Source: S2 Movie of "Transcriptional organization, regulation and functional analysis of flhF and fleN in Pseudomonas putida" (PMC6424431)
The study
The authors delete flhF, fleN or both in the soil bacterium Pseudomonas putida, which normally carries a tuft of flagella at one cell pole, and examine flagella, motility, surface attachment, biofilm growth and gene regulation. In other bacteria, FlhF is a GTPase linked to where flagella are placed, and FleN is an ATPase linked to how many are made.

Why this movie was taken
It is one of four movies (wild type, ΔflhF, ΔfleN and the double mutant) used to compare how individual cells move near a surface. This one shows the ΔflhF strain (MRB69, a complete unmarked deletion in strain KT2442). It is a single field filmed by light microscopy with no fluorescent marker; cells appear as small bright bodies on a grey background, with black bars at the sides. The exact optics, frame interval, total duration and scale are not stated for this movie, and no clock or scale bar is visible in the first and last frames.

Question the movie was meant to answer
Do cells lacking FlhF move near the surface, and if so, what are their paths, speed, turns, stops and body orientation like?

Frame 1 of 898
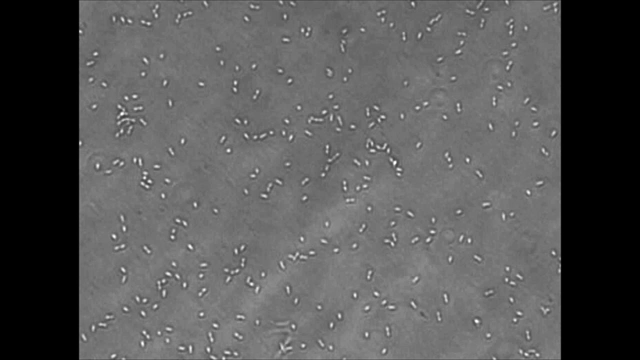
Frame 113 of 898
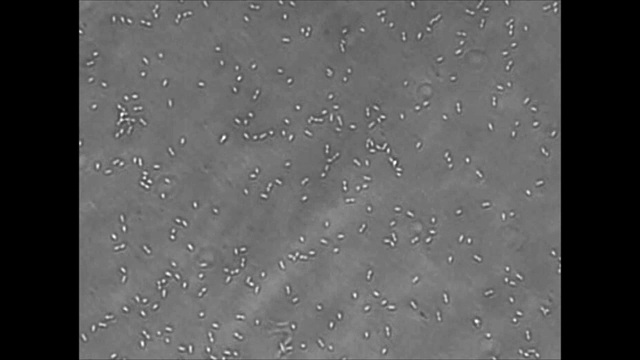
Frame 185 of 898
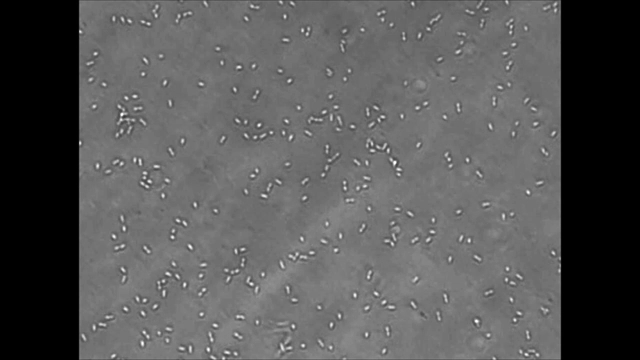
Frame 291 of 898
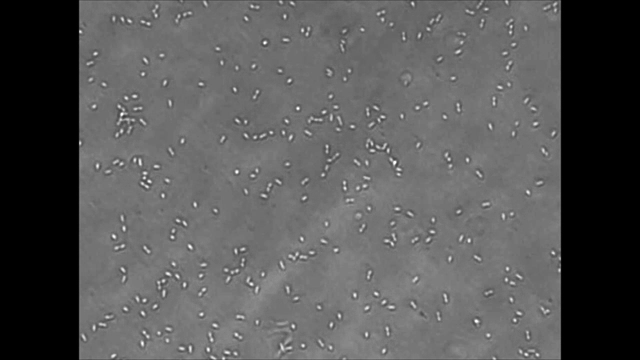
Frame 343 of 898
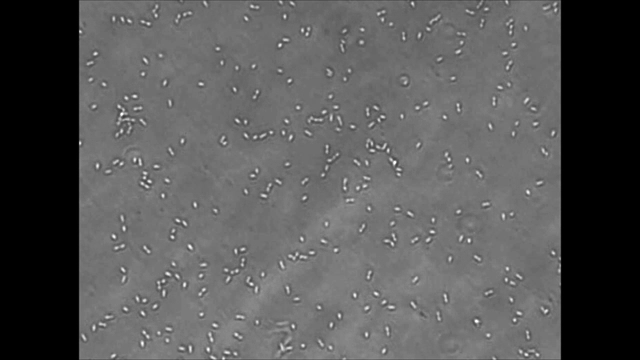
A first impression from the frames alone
Slowly sinking ΔflhF cells become more mobile after they reach the surface. Seen: both cells stay as slowly creeping rings that sharpen over hundreds of frames. After coming into focus they move faster and less steadily. The first pulls off its resident on a curved path around 513-564. The second crawls three to four body lengths by 669, then reaches about a fifth of a body length per frame around 709-736. Established: drag rises and shear flow weakens near a wall, so a passive body should slow down there. Inference: surface contact may wake weak flagellar thrust, or thrust that only reoriented or wobbled the cell in bulk may become directed movement beside the wall. A cell below the centre behaves similarly: it comes into the layer by about 308, rests, and bursts at 397-421. With only two or three cells, chance or local flow is possible.

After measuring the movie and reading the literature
Drifting mutant bacteria swim in bursts when in focus
In one movie of bacteria lacking FlhF, six of eight slowly drifting cells moved faster after coming into focus and two did not, but the link is statistically borderline, other cells swam fast while out of focus, and no control shows that touching the surface caused it.

What is missing comes first: nothing here can show that surface contact causes the change. That needs calibrated height, beads and motor-dead cells, and the movies offer none.

What is seen is real. The first reader's two deltaflhF cells creep as rings, sharpen, and later burst. Cell A comes into focus at about frame 369 and bursts at 539-553 and 663-685; cell B comes into focus at 531 and bursts at 641-673 and 705-735. A third cell also bursts, but began before it was fully in focus. Across eight arrivals, six cells sped up and two parked. Against random times in the same tracks this is borderline: p=0.067, or 0.03-0.04 at other focus thresholds.

Defocused cells share a slow common drift that sharp cells lack. Bursts point in several directions, some against the drift, so they are active. Motion is near diffusive while defocused and persistent while sharp (exponents 1.18 and 1.60).

Two results favour an effect of position: cells leaving focus slowed in 5 of 5 cases, and fast windows were commoner when sharp in 7 of 7 cells that showed both states. Several results cut the other way. Speed and focus correlate poorly within most single cells, and negatively in four. Bursts in A and B come seconds after arrival. Two other defocused cells swam fast, at 5.8 and 7.2 pixels per kept frame, so thrust does not need the focal layer. One wild-type cell also drifted, arrived, sped up and parked, so nothing ties the pattern to loss of FlhF.

I favour intermittent swimming over passive drift (about 50%), with projection and wall rectification or waking about 20% each. If the wall acts, the slowing on departure suits a local effect better than a lasting wake-up. The tracks were stitched by eye, fast dim cells are under-sampled, and 'surface' is inferred from focus.

The paper describes erratic, sideways propulsion and few, misplaced flagella, but the passages read do not discuss landing (Fig 3, S1 Fig). S2 Fig plots two of these cells, my C and D, and its 'flagellar motility tracks' include their drifting legs (match by eye). That is a useful caution for readers of those tracks.

The nearest known result is faster near-wall swimming in P. aeruginosa and E. coli; stator mutants do the opposite, and tethered P. aeruginosa deltaflhF cells keep rotating. What remains new is one small, uncontrolled P. putida deltaflhF example.

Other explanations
1) Projection and orientation (about 20%): motion or a body axis along the line of sight hides sideways movement, and a cell starting a bout may leave or enter focus by swimming. For: focus and sideways speed rise and fall together in C, E and H. Against: A and B creep for hundreds of frames while focus changes slowly. Height is uncalibrated.
2) Wall contact wakes thrust, or the wall turns off-axis thrust into directed movement (about 20% together). For: 6 of 8 arrivals faster, 5 of 5 departures slower, 7 of 7 cells with more fast windows when sharp. The reversal on leaving fits a position effect (rectification) better than a lasting wake-up. Against: 2 of 8 park, pauses of seconds in A and B, C and D had bouts before full focus, F and L had apparent defocused bouts (possible mislinks), and a wild-type cell does it too.
3) Tracking or selection artefact (about 5%): tracks were stitched by eye and fast dim cells are under-sampled, which lowers the defocused speeds.
4) Local flow near the wall (below 3%): drift vanishes in the sharp layer and bouts differ in direction.
5) Brownian release from a resident (below 3%): sharp MSD exponent 1.60 argues against it.

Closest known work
Nearest: PMC7820011 (opened, passages). 3D tracking shows faster swimming within 5 um of a wall: P. aeruginosa PAO1 23.9 to 39.3 um/s, E. coli 15.5 to 29.2. Same: faster near a wall. Differs: vigorous swimmers with no flhF deletion, vertical wall, calibrated height. Left as new: only that one deltaflhF P. putida movie shows a similar association, cell by cell, in cells that otherwise drift.
PMC6759568 (opened, passages): P. aeruginosa wild type no surface-bulk speed difference; motAB and motCD mutants slower at the surface, the opposite sign.
PMC6855561 (opened, passages): tethered P. aeruginosa deltaflhF cells keep rotating on a surface more often (58% at first look) and longer than wild type. Same gene and surface; antibody tethering, no before/after landing.
PMC8755817 (opened, passages): landing-layer tracks of E. coli strains; the poorly motile one mostly Brownian. No before/after contact.
PMC9765564 (opened, passages): P. putida deltamotAB swims weakly and erratically (6.6 v 32.1 um/s); no landing test.
PMC6356978 (not opened, abstract opening only): simulated two-flagellum swimmer near a surface.

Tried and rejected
Camera drift and repeated frames. Flow as the source of the bursts. Low-threshold tracking, dominated by noise, redone at a higher threshold. Automatic count of fast dim tracks (345, mainly noise links) discarded. A third candidate fast defocused swimmer, near frame 505, withdrawn: the seeded tracker did not follow the path I read by eye. Per-cell speed-focus correlation mostly not significant. Focus values were not compared directly between movies because contrast differs. No conversion to micrometres: no scale.

